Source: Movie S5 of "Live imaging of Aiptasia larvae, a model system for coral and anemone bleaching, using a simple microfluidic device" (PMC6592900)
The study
The authors build a one-layer PDMS microfluidic device that holds live, swimming larvae of the sea anemone Exaiptasia pallida (Aiptasia) in traps under flow, so that single larvae and their algal symbionts can be imaged for hours.

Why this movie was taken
It follows one larva in one trap in seawater, with no added stressor. The two outlined triangles are the trap walls; flow holds the larva in the narrowing gap between them (aperture 20 µm, chamber height 90 µm in the larval experiments). Transmitted light only, no fluorescent marker; a single plane is shown ("Plane 1"). Acquisition is described as like the companion movies (50 ms exposures, 5 z-slices). Larvae in the study were generally infected with algae; whether this one carries any is not stated, nor is its flow rate. The printed clock (h:min:s) runs from 0 to about 12 h 8 min. Scale bar 100 µm.

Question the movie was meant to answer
What happens to the body shape, movement and integrity of a single trapped larva over many hours in seawater?

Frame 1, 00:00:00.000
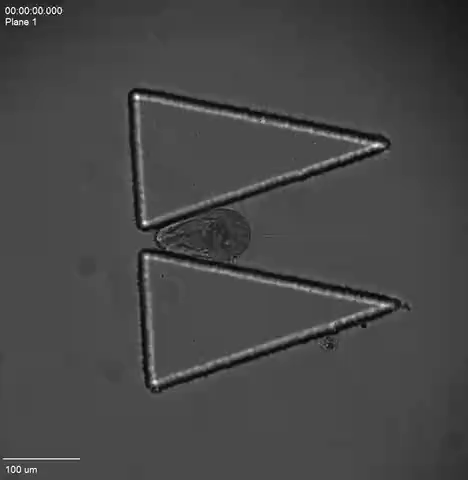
The animal is an Aiptasia planula larva, a swimming sac with two cell layers. In this species a ciliated ectoderm surrounds an endoderm that lines the gastric cavity, with thin mesoglea between them. Beating ectodermal cilia drive swimming, normally aboral pole first, while contractile epithelial cells change the body's shape. The mouth lies at the opposite pole and takes in food and algae, some of which endodermal cells can keep as symbionts.

Here flow pushes the larva into a gap narrower than its body. With no added stressor, the movie asks whether its tissues stay intact and active for about 12 hours under confinement.

At the start the larva is whole. It is about 125 µm long and 65–70 µm wide, with a continuous, smooth outline and structured tissue inside. Its pear shape follows the converging walls, so the soft epithelia are probably deformed by the trap, though planulae also taper naturally. A fine line projecting off the blunt end, away from the gap, is probably the apical tuft of long cilia, which would put the aboral pole upstream and the oral end in the gap. Algae cannot be identified with confidence in this unlabelled view, and one frame cannot show whether the cilia are beating.

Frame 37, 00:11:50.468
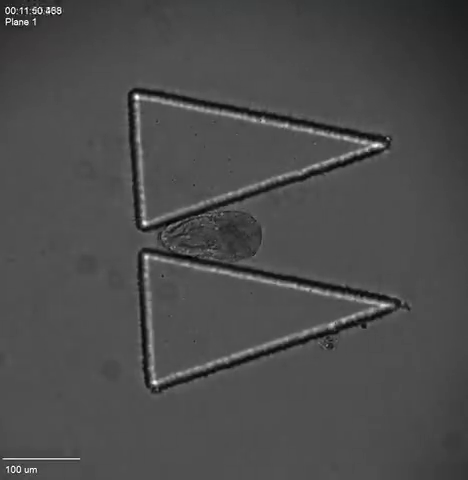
The larva remains intact and changes its posture in the trap, lengthening from about 125 to 135 µm while its width stays similar or falls slightly. Most of this extension occurs within the first four minutes, then largely holds. The blunt end reaches farther upstream while the tip stays just short of the gap, so the larva is not being steadily drawn through. Relaxation of longitudinal contractile epithelial cells could produce this, as could elastic adjustment to the walls or a slight tilt.

The internal folds and the denser mass in the blunt half look different each time, while the outer epithelium stays continuous. The larva is probably turning about its long axis, driven by its cilia as in free-swimming planulae, although tissue movement or a focus shift could also contribute.

The fine upstream line is no longer visible. A tuft could have bent out of focus, but its identification, and the oral–aboral orientation inferred from it, remain tentative.

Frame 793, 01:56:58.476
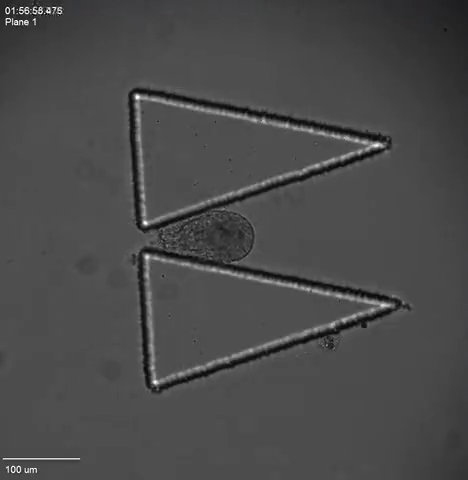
The larva is strongly contractile: its body shortens and re-extends again and again, with about a dozen extensions of at least 5 µm by now. The blunt pole swings over roughly 10–20 µm, often reversing within a few minutes, while the narrow tip stays about 15 µm short of the gap. Body length therefore ranges from about 115 to 135 µm around a mean near 125 µm. The intervals are irregular, so this is not a steady pulse. The blunt half tends to widen as the body shortens, as expected if longitudinal contractile epithelial cells squeeze a fluid-filled sac. Tilting during spin may add to the length changes, but tilt alone would not widen the body, and passive settling under flow would not reverse.

The clear folds near the gap give way to a granular texture, while the dense mass remains in the blunt half. The interior looks very different from one minute to the next, so the larva is probably turning about its long axis as well as contracting.

A fine line reappears upstream of the blunt end near 18 and 43 min, modestly strengthening the apical-tuft interpretation. The epithelial edge stays smooth, and particles collect just beyond the gap. These could be mucus, shed cells or flow-borne debris, so they do not establish tissue damage.

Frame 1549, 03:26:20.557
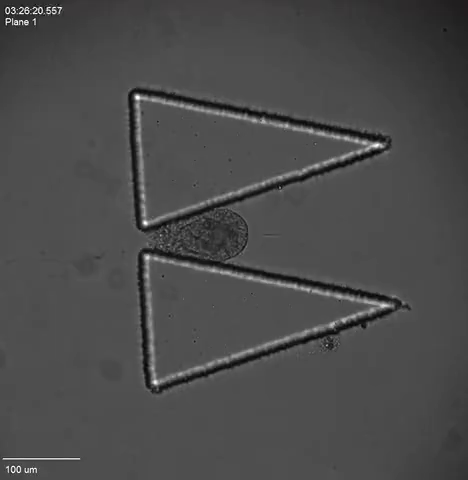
The larva keeps shortening and re-extending more than three hours in, with seven or eight extensions of at least 5 µm over these 90 minutes. The blunt pole typically swings by 8–17 µm, reversing within minutes to tens of minutes, and the blunt half still widens as the body shortens. This favours active epithelial contraction over tilt or passive settling.

The cycles now ride on a slow net shortening. The mean position of the blunt pole has crept about 10 µm closer to the gap, while the narrow end has pulled back a few micrometres from it, so mean body length falls from about 125 to about 105 µm. In shortened states (near 2 h 22 min, 2 h 42 min and 3 h 11 min) the narrow end shows a squared-off dark edge, and from about 2 h 30 min granular material begins to fill the gap beyond it. Rising contractile tone, loss of fluid from the gastric cavity and loss of oral tissue could each shorten the body. Mucus or shed cells could supply the material.

The blunt half keeps a smooth edge and a paler rim around the dense interior, probably ectoderm over endoderm. A fine line lies on the body axis about 20 µm ahead of the blunt end. This could be the in-focus outer part of an apical tuft, though a streaked particle is also possible.

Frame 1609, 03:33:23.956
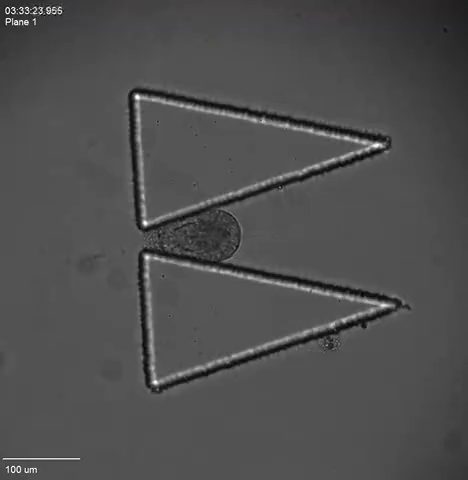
The larva is still moving its body within minutes. Its blunt end draws back 6–8 µm toward the gap over almost five minutes, pushes upstream again by 3 h 32 min, then retreats about 8 µm within roughly 70 seconds. Granular material blurs the narrow end, so total length cannot be read in the extended states. Such a quick reversal nevertheless fits contraction of longitudinal epithelial cells, though some tilting or sliding could contribute.

The outer epithelium remains smooth at the blunt end, and paired boundaries now taper toward the gap around the darker interior, probably marking the ectoderm–endoderm interface. The body shows no clear rupture.

A small curved structure touches the blunt pole near 3 h 30 min, and the fine axial line returns at 3 h 32 min. This recurrence favours a flexible apical tuft over a chance drifting particle, but no continuous attachment is clearly resolved.

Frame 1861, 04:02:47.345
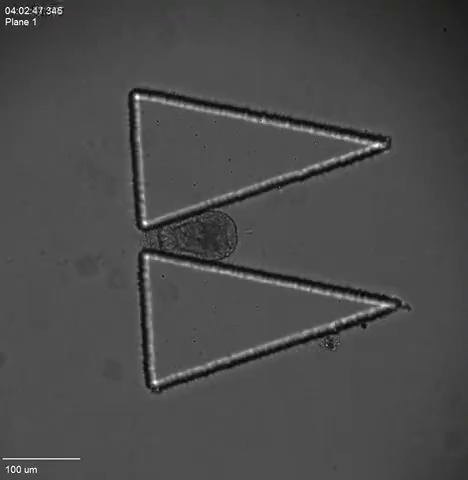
The larva goes through a run of nearly equal contractions. Its blunt end draws back 10–12 µm at about 3 h 39 min, 3 h 44 min, 3 h 50 min, 3 h 57 min and now, and returns to almost the same forward position between them, so one cycle takes roughly five to seven minutes. Some strokes finish within about a minute. Contraction and relaxation of longitudinal epithelial cells remain the best explanation, and such repeatable strokes argue for a neuromuscular or epithelial pacemaker. The late planulae of another anemone, Nematostella, contract their bodies with a muscular-hydraulic system (PMC13499137).

A dark transverse boundary about 20 µm upstream of the gap is clearest in the shortened states, and resembles the squared-off narrow edge seen earlier. It is probably the larva's true narrow end, with granular material lodged in the gap beyond it, which would put the shortened body near 95–100 µm. A crease across tissue still held in the gap is possible.

The blunt-end epithelium stays continuous, and its rim looks radially striped when shortened, probably columnar ectodermal cells. Fine lines recur ahead of this pole near 3 h 50 min and now, still consistent with an apical tuft though visibly detached from the body in this plane.

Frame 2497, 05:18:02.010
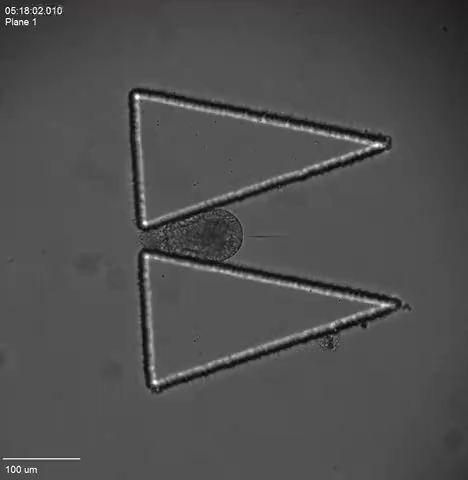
The larva keeps contracting after five hours, but the strokes become smaller. Its blunt end pushes about 13 µm upstream by 4 h 16 min and gives this back by 4 h 25 min. Three or four further cycles up to 4 h 55 min span only 6–10 µm, and then the pole shifts by about 5 µm or less until a single extension of about 9 µm just before 5 h 18 min. Weaker contraction is probable, although tighter wedging against the material in the gap could also limit movement. The interior pattern now changes less from minute to minute than in the first two hours, which suggests slower turning as well.

The transverse boundary near the gap persists through the large extension, so it is not just a crease made by shortening. It moves with the contractions, as expected of the body's own narrow end, but it blurs into granular material now.

The blunt-end epithelium remains continuous around the dense interior, with no visible rupture. Ahead of it, a straight axial line about 50 µm long now begins within 10 µm of the pole. This strengthens the apical-tuft reading, although its base is unresolved and a particle streaked along the flow remains possible.

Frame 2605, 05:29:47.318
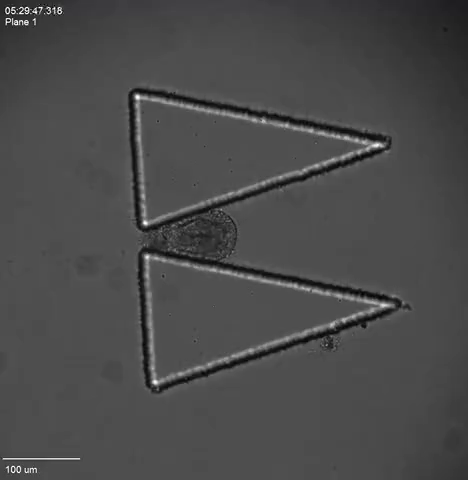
The larva shortens again, but more gradually than in earlier episodes. Its blunt end draws back about 9 µm over the first eight minutes, then stays nearly still, ending about 8 µm short of where it began. The narrow end stays near the gap, so sustained tension in longitudinal epithelial cells is probable, although slow tilting could add to the change. The larva can still make a long stroke, but it takes several minutes where similar strokes earlier took one or two.

As the body shortens, the paler outer layer separates more clearly from a pear-shaped interior, probably ectoderm around endoderm. A dark axial streak also appears, perhaps a narrowed gastric cavity or folded endoderm, though slight rotation or refocusing could expose the same layers. The outer epithelium remains continuous.

The transverse boundary near the gap persists, with granular material beyond it. The axial line fades early and does not return here; a bending tuft or a particle leaving the plane could explain this.

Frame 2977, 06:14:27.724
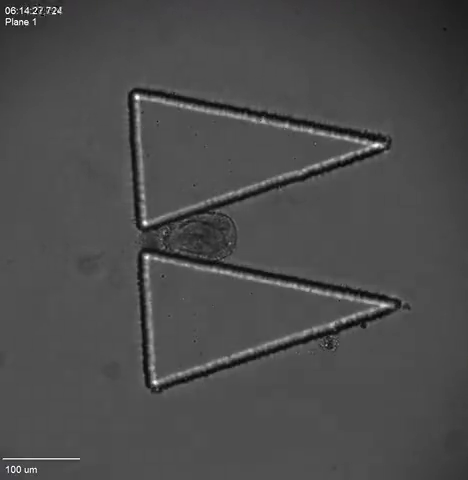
The larva's contractions fade out over these 45 minutes. Its blunt end still makes a few reversals of 6–9 µm until about 6 h, then varies by only about 4 µm around a shortened posture. Some single steps still take about a minute. Sustained tension in contractile epithelial cells, fatigue of those cells, or a stable fit between the walls and the material in the gap could hold it there.

The inside changes gradually. In the last eight minutes the granular mass gives way to an oval, folded interior set off from a paler outer layer, probably endoderm folded around a narrowed gastric cavity inside ectoderm. A slow turn, tissue movement or a slight change of focus could reveal these layers.

The narrow end now looks rounded and closed about 20–25 µm short of the gap, with granules along its edge and smoother material filling the gap. This favours a true body length near 90–95 µm. The tip was sharply outlined closer to the gap at the start, so the larva has probably shortened by about a quarter rather than merely been mismeasured. The material could be mucus or shed cells, but a thin, out-of-focus tissue extension remains possible. The blunt-end epithelium stays continuous. The axial line returns briefly near 5 h 59 min, again detached.

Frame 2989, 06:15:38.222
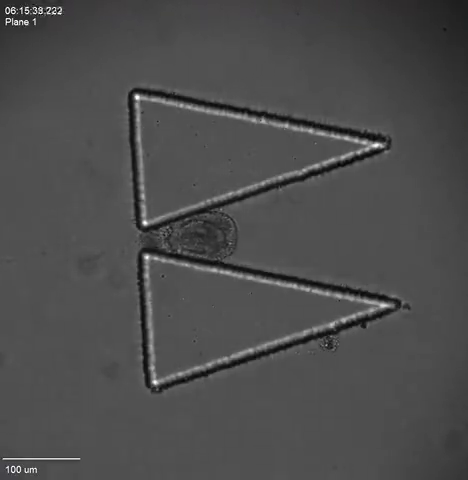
The larva keeps its shortened outline, with the blunt end moving no more than about 2 µm, and its interior shifts only a little within 70 seconds. The broad folds look darker at their core and sit inside a clearer, nested boundary. The paler outer layer at the blunt end looks finely granular or striped, as expected for columnar ectoderm around endoderm. Slow turning about the long axis or endoderm shifting around the gastric cavity could produce this, but the image also brightens slightly here, so a small focus or lighting change may contribute. In the first two hours the inside changed far more over a similar interval, so this larva is now comparatively still rather than spinning briskly.

The narrow end no longer looks cleanly rounded: granules blur its edge, and smoother material tapers from it into the gap, so a thin extension of tissue may still reach the gap. The blunt-end epithelium remains continuous.

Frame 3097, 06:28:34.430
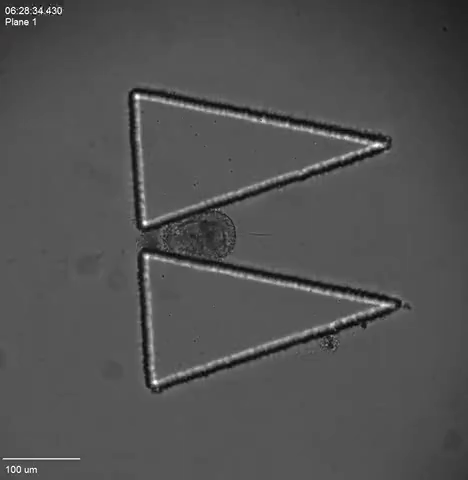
The larva keeps its shortened posture, with the blunt end staying within about 5 µm and no clear contraction stroke, while its interior changes slowly. The nested boundary around a dark core gives way to pale axial streaks and a dark mass in the blunt half, with granular tissue toward the gap. Slow turning about the long axis or endoderm moving around the gastric cavity could do this. The trap walls also sharpen slightly over the first minutes, so part of the difference may be focus. The outer layer at the blunt end stays continuous, with no sign of rupture.

Fine lines reappear ahead of the blunt pole. Near 6 h 24 min they slant steeply off the body axis; now a single line about 30 µm long lies on it. The earlier slant is steeper than the trap wall, which suits a flexible apical tuft bending better than a particle streaked along converging flow, but the base is still unresolved.

The narrow end again looks rounded and granule-edged, separate from the darker material in the gap. This partly restores the case for a true body length near 90–95 µm.

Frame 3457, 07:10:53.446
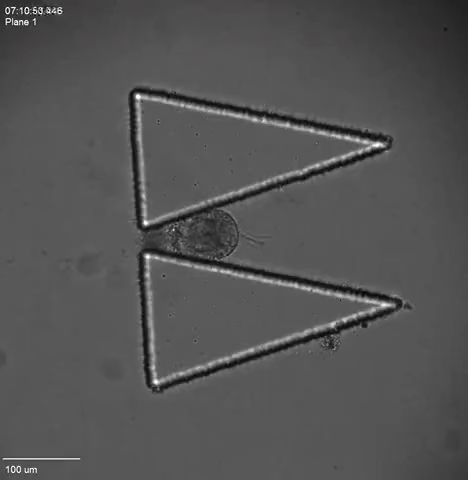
The larva now gives the best evidence yet that its aboral pole faces upstream and carries an apical tuft. A filament 35–40 µm long nearly or just touches the blunt pole at 6 h 42 min, slants off the body axis, then lies along it touching or nearly touching the pole by 7 h 04 min. It now separates into at least two bent strands fanning from near the pole. A particle carried by flow should not return to the same base in different directions, so a bundle of long, flexible cilia is probable, though frames this far apart cannot show beating. The filament's absence near 6 h 36 min probably means it left the focal plane.

The blunt end changes little: it advances about 5 µm, retreats by 6 h 57 min and partly recovers, slowly and without the quick strokes of the first hours. The narrow end recedes instead. Its granular edge now lies roughly 35–40 µm from the gap, against about 25 µm an hour ago, and smoother, darker material fills the space left behind. The larva is probably losing or retracting tissue at its oral end, although granules and tapering material still blur the exact boundary. The dense tissue sits as a rounded mass in the blunt half, inside an outer epithelium that remains continuous there.

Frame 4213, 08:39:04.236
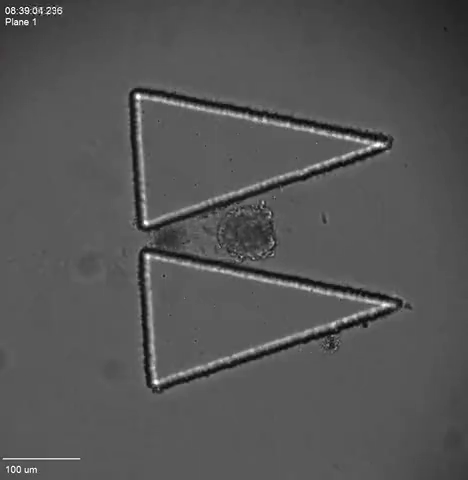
The larva is now losing epithelial integrity and comes free of the gap. At 7 h 41 min the whole body lurches about 12 µm upstream within roughly a minute, opening a clear space between its narrow end and the dark material in the gap. This confirms a separate body, now only about 80–85 µm long, which then settles back over the next half hour. Granular, rounded bumps show on the flanks by about this time, thicken from the narrow end until 8 h 10 min, and roughen the blunt pole by about 8 h 25 min. Ectodermal cells are probably rounding up, blebbing and losing adhesion.

The apical tuft outlasts much of this damage. At 8 h 32 min the body jumps about 35 µm upstream within some 70 seconds and advances to about 50 µm by 8 h 34 min, its tuft still standing on a smooth part of the pole and swinging toward one wall. A minute later the body has slipped back about 45 µm, the tuft is gone from view and a smooth edge faces the gap, so the larva has probably turned over. It then moves upstream again as a squared-off, bumpy mass about 75 µm across.

Dark material stays near the gap but also shifts upstream, so weakened or reversed flow probably contributed to the release; ciliary swimming or spring-back of squeezed tissue is possible. Prolonged confinement or low oxygen could be responsible for the damage, but death is unproven without a viability marker.

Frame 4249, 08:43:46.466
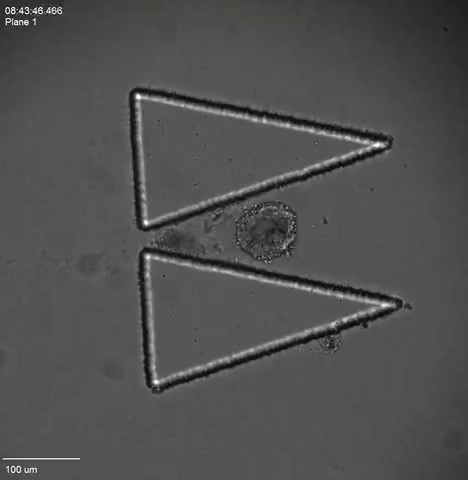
The larva rounds up and moves a little farther from the gap. Within about two minutes its squared-off upstream side rounds into a nearly circular body about 75–80 µm across, still fringed by granules that are probably blebbing or loosening ectodermal cells. The fringe is uneven: bumps crowd the upstream side, while the side facing the gap keeps a smoother rim with faint radial striations, probably surviving columnar ectoderm of the aboral pole after the body turned over. A darker core shows inside, so some ectoderm–endoderm organisation probably survives. Contraction into a ball, or turning toward an end-on view, could both produce this shape.

The body creeps about 5 µm upstream, then travels some 17 µm farther in the last 70 seconds. The dark material stays lodged near the gap while wispy fragments, probably mucus or shed cells, lie in the space behind the body. Weak, fluctuating water movement could carry the loose body while the lodged material stays stuck; residual ciliary swimming is also possible. No apical tuft is visible, and viability remains unproven.

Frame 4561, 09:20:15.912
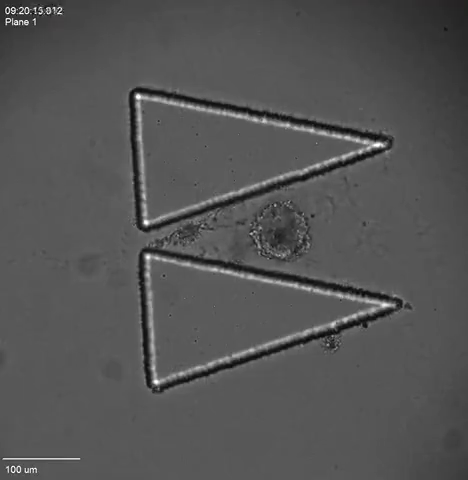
The larva stays rounded and clear of the walls while its surface continues to break up. Its body remains about 75–80 µm across, so there is no obvious loss of bulk. A smooth, radially striped arc, probably the last intact columnar ectoderm, still faces the gap until about 9 h 12 min. By 9 h 18 min the granular fringe forms a thick, bumpy band around almost the whole body, probably of blebbing or detaching ectodermal cells.

The inside keeps changing: a notch on the upstream side disappears, a granular lobe bulges sideways near 9 h 14 min, and now concentric layers surround a dark core. Slow turning could expose these different views, driven by residual cilia or passive tumbling; tissue breakdown is an alternative.

The body wanders back and forth along the trap by 10–15 µm, then moves a similar distance farther upstream after 9 h 14 min. A strong current should push this unwedged body back, so flow is probably weak and unsteady. The material in the gap remains anchored as a stringy clump, while more wisps, possibly mucus or shed cells, lie upstream. No tuft is visible; viability remains unresolved.

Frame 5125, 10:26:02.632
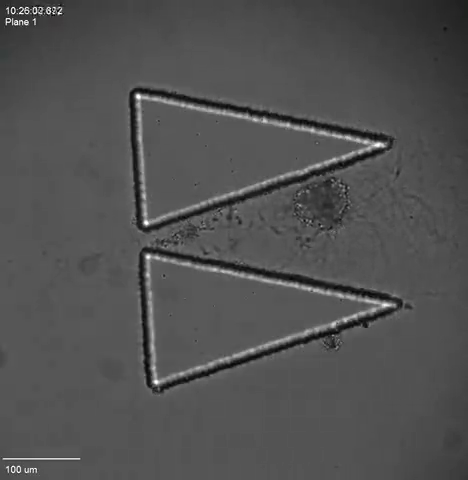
The larva's surface is now shedding material while the body wanders loose in the trap. It drifts about 30 µm back toward the gap by 9 h 36 min, returns upstream by 9 h 46 min, then moves roughly 60 µm farther upstream and toward one wall between 9 h 53 min and 10 h 05 min, most of it in under four minutes. After advancing a little more it slips back about 20 µm. Even the fastest sampled leg averages only about 0.2 µm/s and its direction keeps reversing, so passive drift in weak, fluctuating water is more likely than directed swimming, although some residual ciliary beating cannot be excluded.

Granular strands trail from the gapward side after the large move, and a separate clump lies beside the body. They are probably mucus with loosened ectodermal cells. The body stays about 70–80 µm across. Its dark core is off-centre, with a paler space beneath the granular fringe, probably endoderm separating from the failing ectoderm. The core remains compact, but no coordinated contraction or tuft is evident, and viability is unproven.

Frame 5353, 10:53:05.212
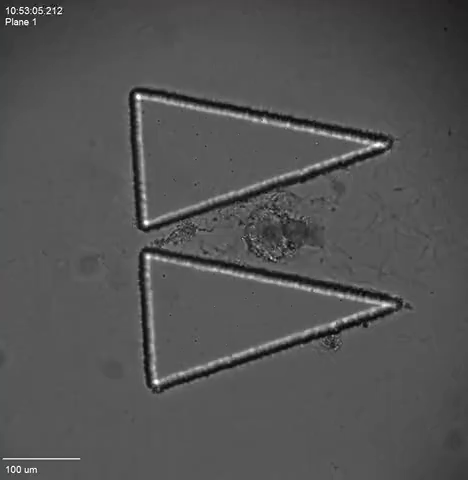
The larva turns part of its inside out: dark inner tissue emerges through one side of the granular ring. From about 10 h 32 min the ring no longer covers the upstream side, where dark tissue lies bare. This tissue becomes a distinct lobe by 10 h 45 min, and now extends some 40–50 µm beyond the ring, stretching the whole body to about 105 µm along this axis. Endoderm and the lining of the pharynx may be everting through a widened mouth, or endoderm may be herniating through a breach in the failing ectoderm. The legend of this movie speaks of a 'de-mouthing' behaviour following loss of viability, which fits an oral opening better, but the mouth itself cannot be recognised here. The core is no longer compact.

Fine spikes radiate from the bare tissue by 10 h 35 min, perhaps mucus, cilia or discharged nematocyst threads. A dark, rounded, cell-sized body appears at its edge near 10 h 34 min, and brighter ones near 10 h 45 min. They are probably detaching cells, although released algae, about 7–10 µm across in this species (PMC4726165), cannot be excluded.

The body slides about 60 µm back toward the gap, faster after 10 h 40 min, which fits passive transport by gapward flow. No coordinated contraction is evident, so recovery looks unlikely.

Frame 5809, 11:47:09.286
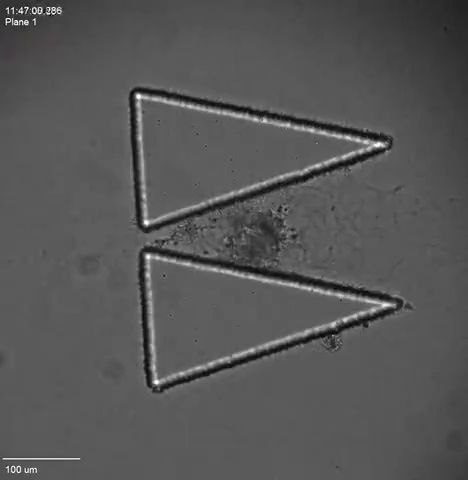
The larva's body plan breaks down over this hour as the granular ring and the emerging inner tissue merge into one irregular mass. The lobe stays attached but becomes paler and strand-fringed from about 11 h 02 min. The ring can still be traced until about 11 h 25 min, then loses its outline. Because the tissue never draws back in, this is not a reversible opening of the mouth or a turned view of an intact animal. Loss of cell adhesion, probably with cell lysis, could mix ectoderm and endoderm.

By now no continuous epithelium can be followed. Dark patches remain within a ragged mass about 75–95 µm across, with several dark, rounded, cell-sized bodies at its upstream edge; these could be detached larval cells or released algae.

The remains drift about 20–25 µm gapward, slowly and with small reversals, probably restrained by mucus, the walls or weak flow. The stringy clump near the gap stays anchored. With no organised movement visible, the larva as an organism is very probably dead, although individual cells could survive.

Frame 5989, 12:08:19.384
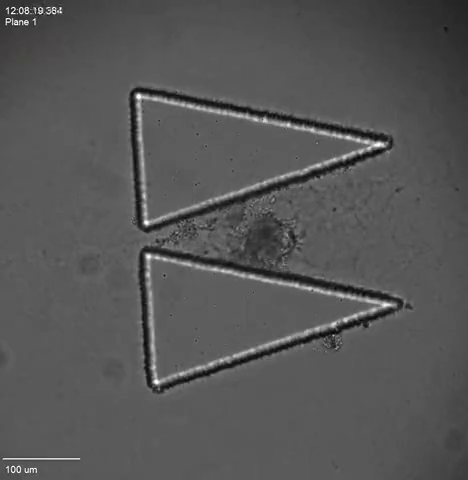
The larva's remains persist as a compact mass rather than dispersing, with no sign of recovery. The mass stays near the same place, ending only about 10 µm farther upstream, and by 11 h 57 min its darker part has gathered into a rounded core about 60–65 µm across inside a granular, spiky fringe. Some tissue, perhaps endoderm, therefore still coheres, though no epithelial layer can be followed. Mucus or surviving cell contacts probably bind it; active regrouping of living cells is possible but unproven.

The core's dark patches rearrange every few minutes, so the mass is probably turning or its tissue is shifting, by weak flow or by cilia still beating on surviving cells. The dark, cell-sized bodies at the upstream edge are less distinct, while granules persist near the gap.

Over 12 hours, the larva contracted vigorously for about five, fell nearly still by about six, and kept a continuous blunt-end epithelium until about eight before its body wall failed. Without a parallel untrapped larva or a viability marker, the movie cannot show why, or the exact time of death.

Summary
An Aiptasia planula is a ciliated ectoderm around an endoderm-lined gut. Cilia drive swimming and turning, and contractile epithelial cells change body shape. Here flow wedges the larva into a gap narrower than its body, with its probable apical tuft upstream and so its oral end toward the gap.

At time 0 the larva is smooth, pear-shaped and about 125 µm long. For about five hours it shortens and re-extends several times an hour, by 10–20 µm at first. Between 3 h 34 min and 4 h 03 min it makes five nearly equal strokes. The blunt half tends to widen as the body shortens, which supports contraction over tilt. The strokes shrink after 4 h 25 min and have nearly stopped by about 6 h, and the inside also changes less from minute to minute. Meanwhile the mean body length falls to about 105 µm by 3–4 h and 90–95 µm by 6 h, while granular material fills the gap from about 2 h 30 min.

At 7 h 41 min the body lurches away from that material. Surface bumps spread along the flanks from about then and roughen the blunt pole by 8 h 25 min. At 8 h 32 min the larva jumps free, still carrying its tuft until 8 h 34 min, then probably turns over. It rounds up, drifts and sheds material. Inner tissue bulges out between 10 h 32 min and 10 h 53 min. The granular ring dissolves after about 11 h 25 min, and a compact, fringed remnant persists at 12 h 08 min.

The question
The movie answers this well for one larva. Shape goes from an extensible pear (0, 12 min) to a shortened one (6 h 16 min), a ball free of the gap (9 h 20 min), a body with inner tissue protruding (10 h 53 min) and a disorganised remnant (12 h 08 min). Movement goes from frequent contraction, to near stillness, to slow drifting with repeated reversals. Integrity holds at the blunt end until about 8 h, though the narrow end recedes hours earlier. The legend calls this loss of viability followed by 'de-mouthing'. The bulge at 10 h 32–10 h 53 min is the best candidate for the second event, though the legend does not say which frames it means.

The movie cannot show why the larva failed or exactly when it died. With one animal and no untrapped control, the outcome cannot be generalised to trapping in seawater.

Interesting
1. Contraction fades and the body shortens well before the surface breaks. The order is clear: material in the gap from 2 h 30 min, weaker strokes after 4 h 25 min, near stillness by 6 h, bumps from about 7 h 40 min. Mucus or shed cells may plug the trap and lower oxygen, or the cells may simply tire under load; the cause is a guess. Tracer beads, an oxygen sensor and a mucus stain, with wider gaps and untrapped larvae as controls, would test it. Stroke size could be an early sign of failing health.

2. Damage appears first at the narrow end and flanks and reaches the tuft-bearing pole last. Local pressure or shear may start a spreading loss of adhesion, or the oral end may be more fragile. I am fairly confident of the direction, less so of the mechanism. Membrane, junction and death markers at different gap widths or flow rates, and larvae trapped the other way round, would separate these.

3. Inner tissue emerges about two hours after the body comes free, on the side where the ring has opened. Eversion through the mouth and herniation through a torn wall are both possible. Labelling the pharynx or mouth rim and the endoderm, in fast z-stacks, would show which opening the tissue uses.

